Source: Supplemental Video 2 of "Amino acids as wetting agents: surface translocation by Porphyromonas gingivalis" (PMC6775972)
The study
The authors ask how P. gingivalis, historically regarded as sessile and non-motile, behaves when confined between two surfaces. They compare strains and mutants using time-lapse microscopy, transcriptomics and metabolomics.

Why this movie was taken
It is part of the basic description of strain 381, a highly fimbriated strain without a capsule, here untreated. Cells were stabbed through soft agar (0.3%) in a chamber slide and filmed anaerobically at the interface between agar and coverslip. The medium was BHI or blood agar; which one is not stated for this movie. Phase contrast, single panel, no fluorescent markers, so grey levels do not report any molecule. The position of the stab is not marked in the frames. Images were taken every 5 min; the movie covers about 36 h, compressed by merging frames and then sped up 32 times. No running clock is printed, and the time since inoculation at the first frame is not given. Scale bar 10 µm.

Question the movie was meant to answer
What do cells near the inoculation site do over time at the agar-coverslip interface, and does their distribution across the field change?

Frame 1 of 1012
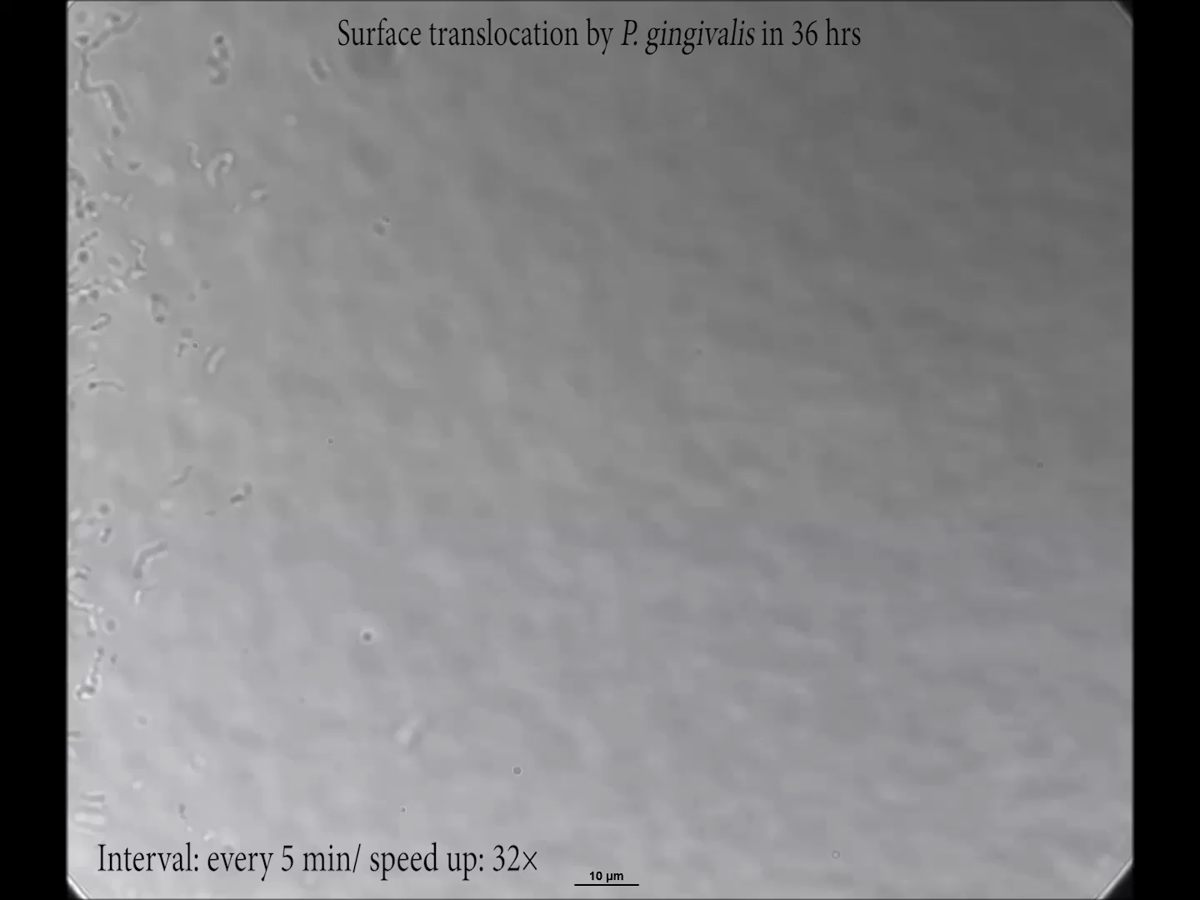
Porphyromonas gingivalis is a short, Gram-negative anaerobic rod that lives in the crevice beneath the gum. It has no flagella. It draws energy mainly from peptides, which its secreted gingipain proteases release from host proteins, and it holds on to surfaces and partners with FimA and Mfa1 fimbriae. Strain 381 carries abundant fimbriae and no capsule, so its cells should adhere readily to glass and to each other. Here the bacteria are confined between soft agar and a coverslip, a thin, moist space perhaps comparable to tight spaces in tissue. The experiment tests whether they stay and pile up where they were placed or spread outward. Spread could come from active movement, from dividing cells pushing their neighbours, or from passive carriage in fluid, and each should leave a different pattern.

At the start the population is sparse and one-sided. Single rods, pairs and short, bent chains lie mostly within about 30 µm of one margin, probably the side nearer the stab, while nearly all of the remaining field, more than 100 µm across, is uncolonized. The chains suggest daughters that have stayed attached after division, or cells that stuck together. Several cells are blurred, so they probably sit slightly off the coverslip plane. One frame cannot show whether any are moving.

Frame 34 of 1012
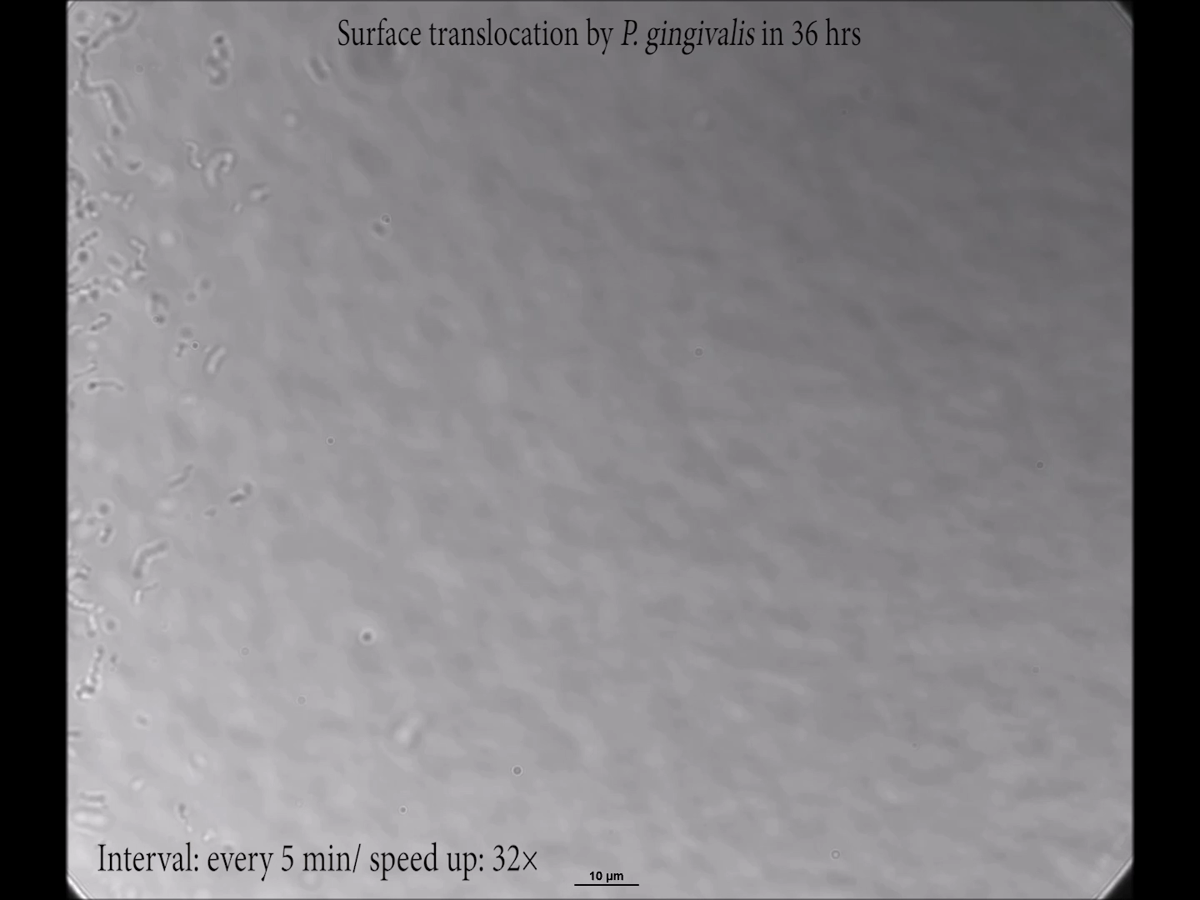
The bacteria reveal nothing about their behaviour here, because the movie holds one image throughout: rods, bent chains and the few outlying cells match exactly, and so does the background grain. If the 36 h is spread evenly over the movie, this covers roughly 70 min. Live cells under soft agar should at least jostle in that time. In a companion recording from this study, chains at the edge of a population bend and change place within seconds.

The stillness therefore can't be read as fimbrial adhesion, confinement, absence of fluid flow or a lag before growth. No chain lengthens or splits, but a held image could not show it. Slightly crisper outlines reflect image compression rather than growth. Whether strain 381 moves at all, and whether cells leave the populated margin, must be judged from the next real image.

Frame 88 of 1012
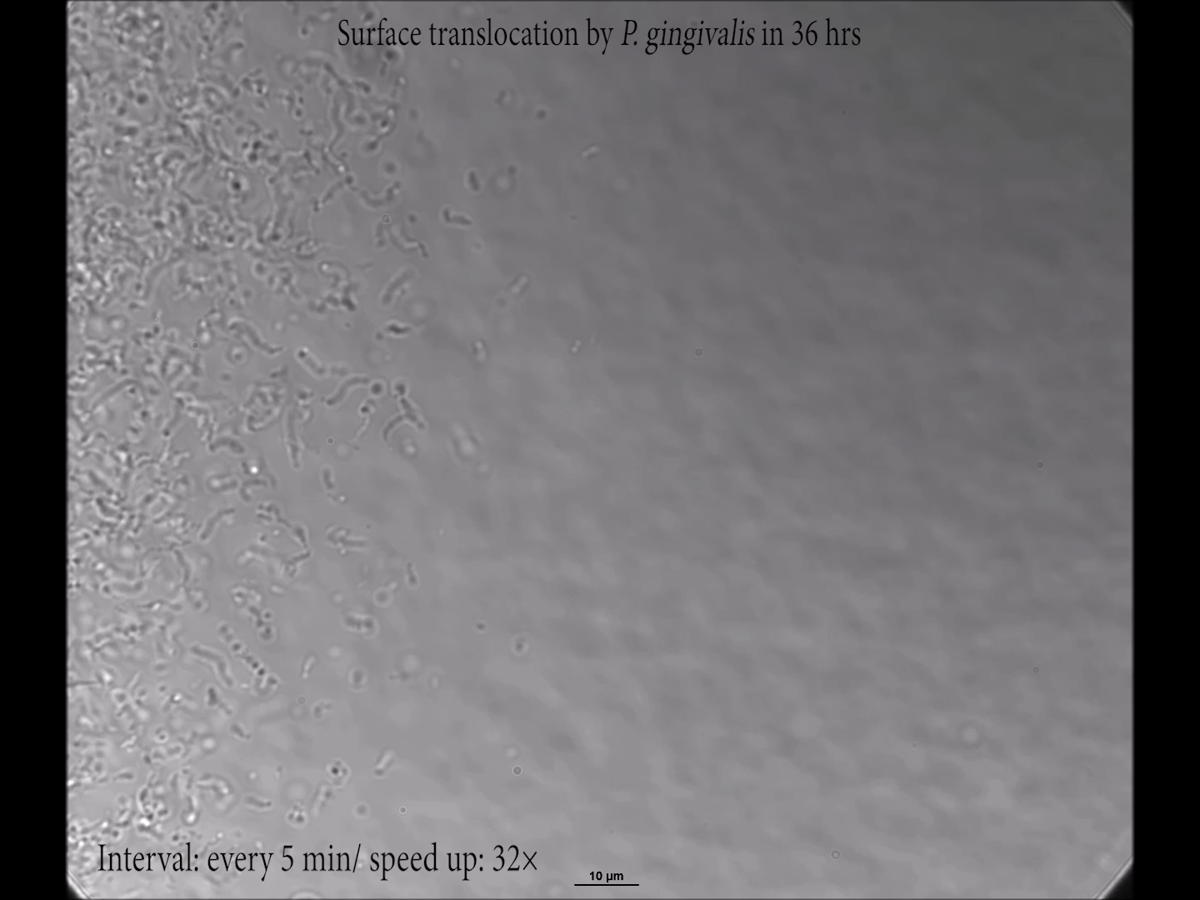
The population has expanded into the empty field. Crowded rods and bent chains now fill the zone nearest the margin, their loose edge has advanced from about 30 to 55 µm, and scattered cells lie some 80 µm out. This came as one abrupt change between two held images, probably about 2 h apart if the stills are spaced evenly through the movie.

Cell-like bodies in the field increased roughly sevenfold. Division alone would need nearly three rounds in that time, whereas P. gingivalis usually takes hours per division (one chemostat study grew strain W50 with a 6.9 h generation time; PMC10470040). Most of the new cells therefore probably arrived from outside the field, with growth a lesser contributor. The edge is ragged, with cell-free gaps and separate cells ahead of it, whereas division pushing neighbours would more readily give a continuous, packed front. Earlier outlying cells can't be recognized in place, which fits relocation, but intermittent fluid carriage or a stage shift remains possible. The mixed orientations don't decide between active movement and passive carriage.

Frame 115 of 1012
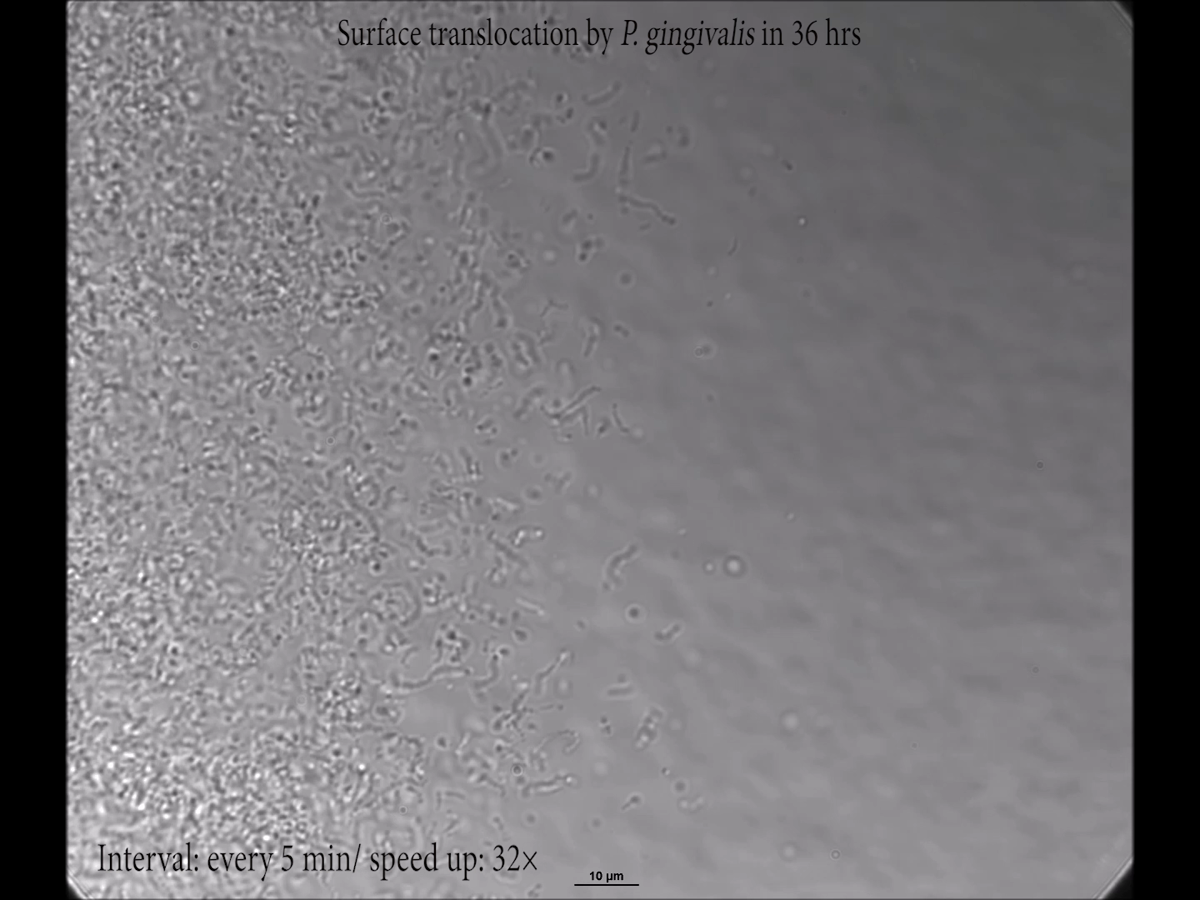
The bacteria are both pushing the frontier outward and filling in the ground behind it. The crowded zone now reaches roughly 50 µm from the margin, the loose edge has moved from about 55 to about 80 µm, and outlying cells lie beyond 100 µm. Filling in requires more cells locally, through division, continued arrival from the stab side, or both. Cells there overlap and blur, suggesting they are stacking at slightly different depths.

The leading cells remain separate rods, bent chains and small groups with open gaps between them, so a packed mass pushing outward still looks unlikely to explain the advance alone. Neighbours probably stay loosely associated as they spread, perhaps through fimbriae, which carry no label here. The earlier edge pattern, including its beaded chain, does not reappear displaced as a block, which weakens a simple stage shift. Without tracked cells, active movement and intermittent fluid carriage remain unresolved.

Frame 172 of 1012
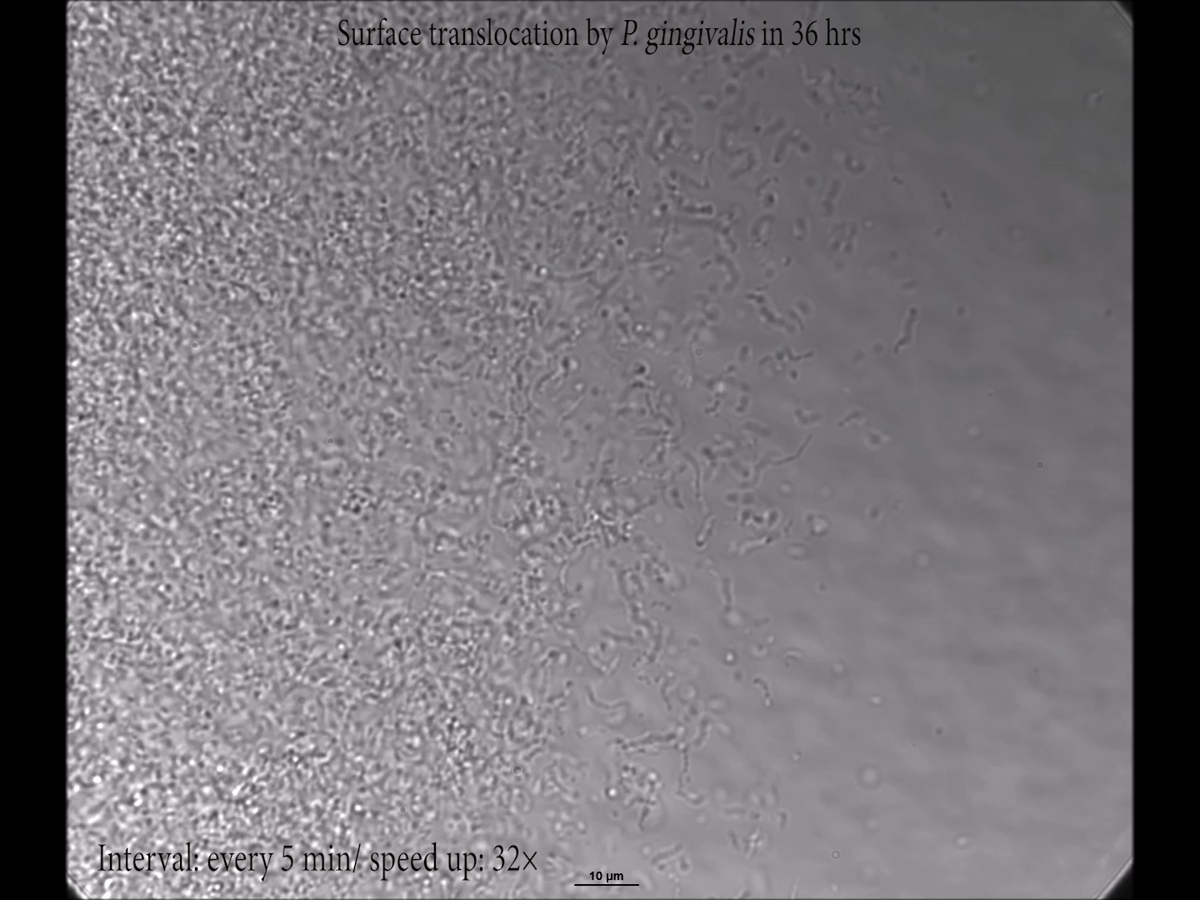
The population is dispersing outward faster than it packs in behind. In one step after a held image, the loose edge moves from about 80 to 115 µm from the margin, with a few rods and chains beyond 130 µm, while the crowded zone grows only from about 50 to 70 µm. The sparse belt between them has therefore widened, whereas cells simply pushed by dividing neighbours should stay close to the packed mass.

The crowded zone does not thin as it supplies this belt: its cell-free gaps have closed, and earlier clumps and bent chains are no longer recognizable among overlapping cells. Division, continued arrival from the stab side, or both must be adding cells. Leading cells are still separate rods, curved chains and small groups in mixed orientations, so any fimbrial contact between them is probably loose enough to allow spreading. Repeated advance in one direction fits migration, but slow outward fluid creep is not excluded, and no cell can be tracked across the step.

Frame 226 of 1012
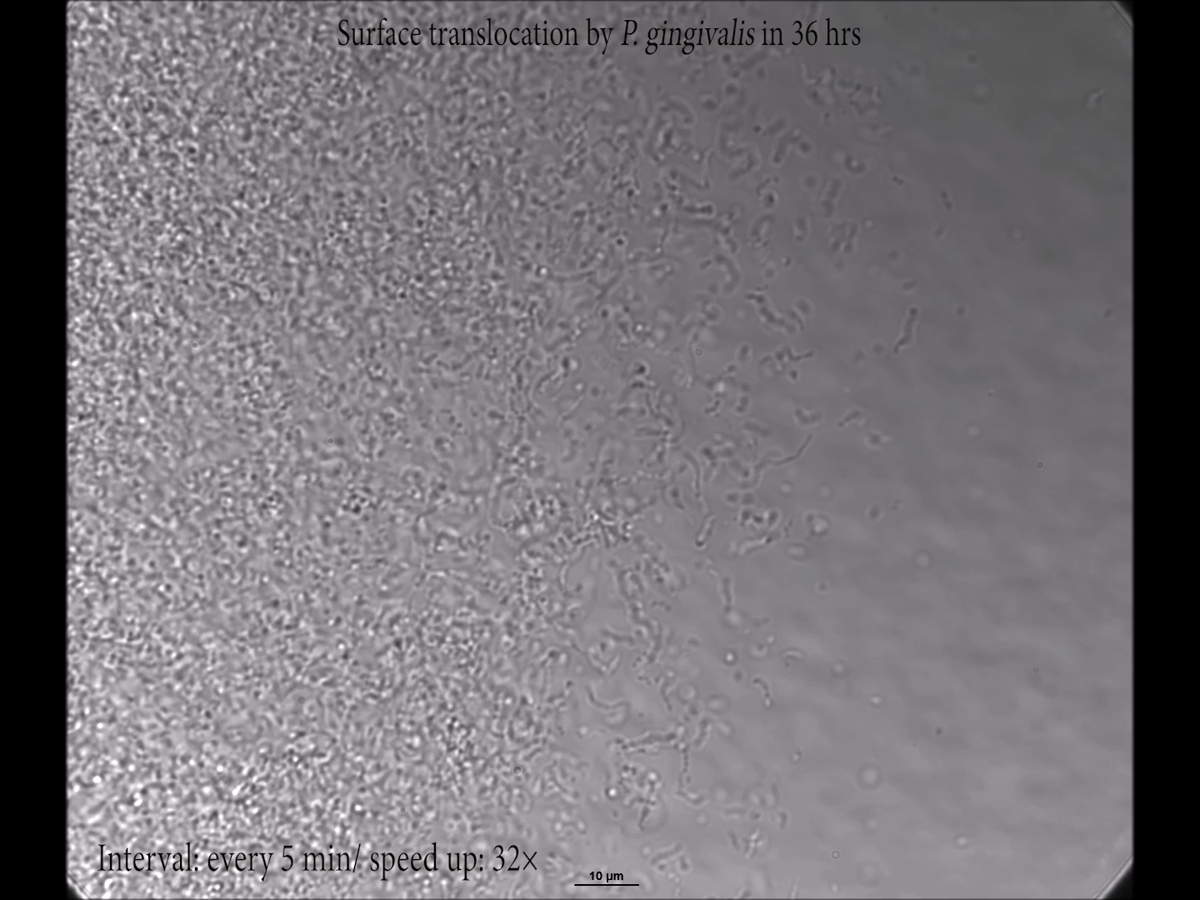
The bacteria show no change over this interval. The crowded zone, the sparse belt ahead of it and the outlying rods and chains keep the same positions and shapes, including the isolated chain about 130 µm from the margin. Even the densely overlapping cells match one for one. In live, unfixed bacteria, at least slight jostling or division would be expected over hours, so this is almost certainly one held image rather than a population that has stopped spreading.

The interval therefore says nothing about adhesion, growth or speed, and it leaves active migration and slow fluid creep unresolved. The next real step will help if the leading cells go on separating from the crowded mass, or if the mass catches up with them as division and arrivals fill the belt.

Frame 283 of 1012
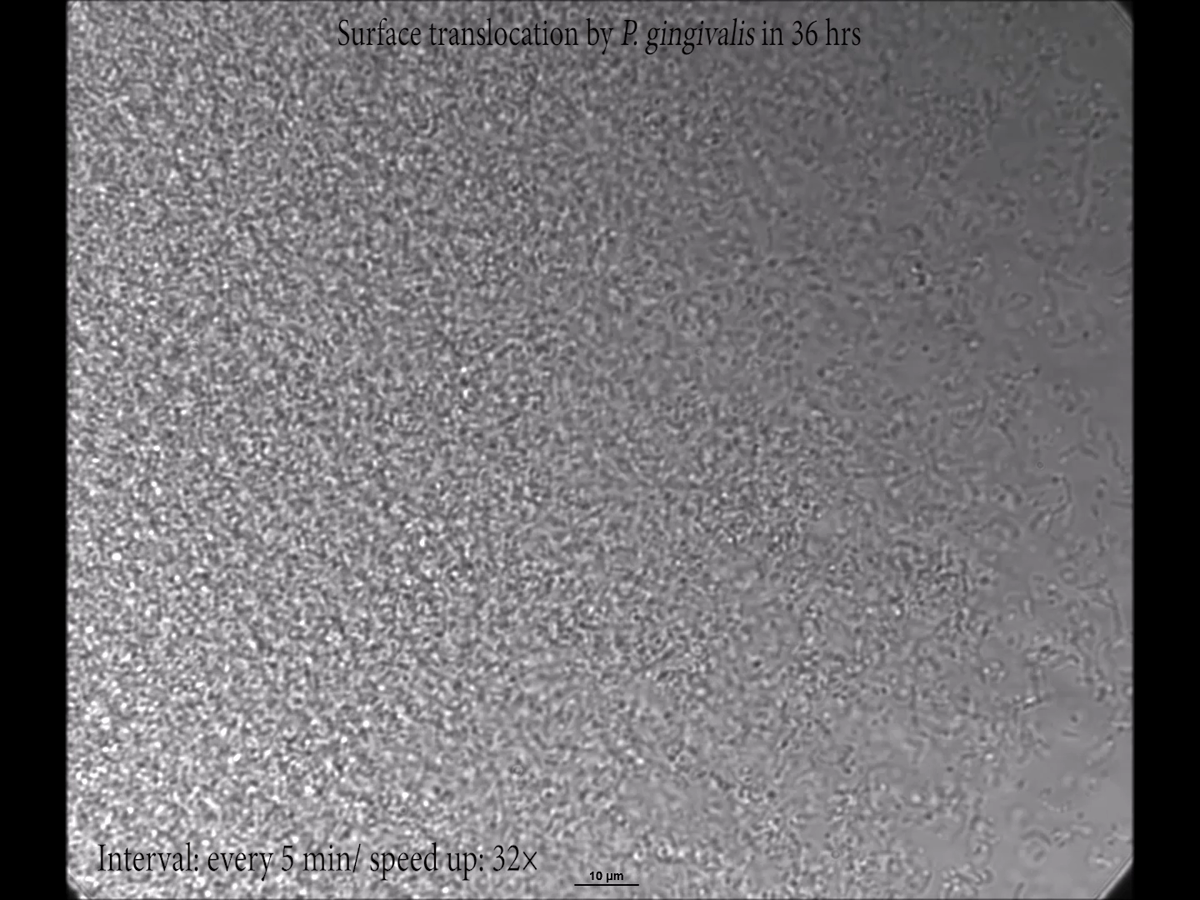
The crowded population is now catching up with its scouts, turning the sparse belt into dense cover while the leading cells carry on outward. This took two real steps separated by a held image. The crowded zone spread from about 70 to roughly 90 and then about 120 µm from the margin, and the loose edge passed from about 115 to 135 µm and then to the far limit of the field. The front has therefore left view, and the belt's full width can no longer be measured.

The cells fill in unevenly: dense patches form ahead of the continuous mass with thinner ground between them. Scouts probably found these patches by dividing locally, by gathering with arrivals, or by both, perhaps with fimbriae helping neighbours hold together. Behind them, individual cells are lost in overlapping, probably stacked layers. The mass advancing this far means pushing by growth may now contribute more, but separate rods and chains still lead it. Active migration and slow fluid creep remain unresolved.

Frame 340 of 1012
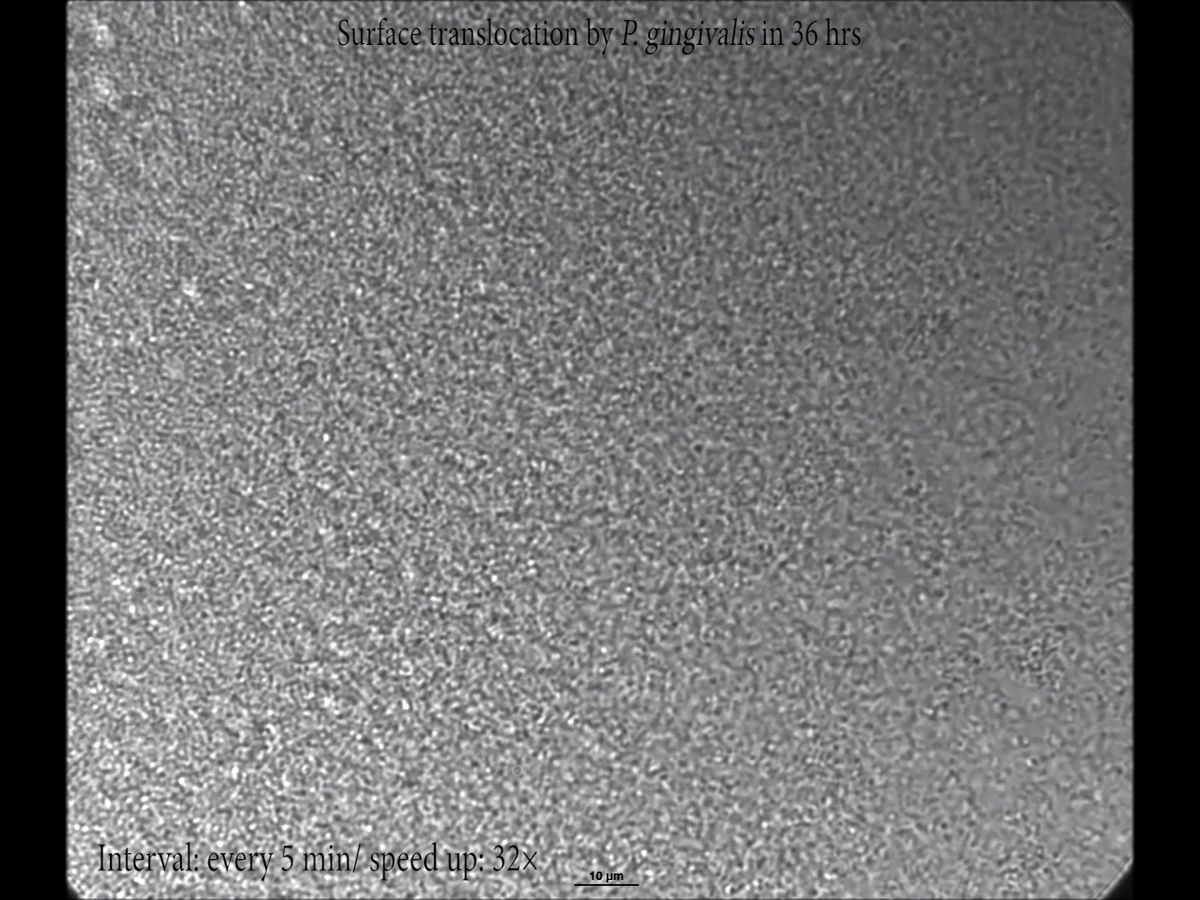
The bacteria are now turning most of the field into crowded cover, so the original one-sided distribution is flattening. After a long held image, one step carries the dense zone from about 120 to roughly 140–150 µm from the margin. The ground that held separate scouts and chains is now largely a mesh of touching cells, with only small thin patches toward the far limit. The patchy clusters ahead of the mass have merged into it.

The source side stays packed while this ground fills, so the cells there are not simply being redistributed; division, continued arrival, or both must be adding cells. The texture near the margin has become finer, and a few bright spots have appeared there. These may reflect deeper stacking or small aggregates, but a focus shift could do the same, so I wouldn't infer smaller cells. With the front out of view, this step shows filling in more than spreading, and cannot separate migration from growth or fluid creep.

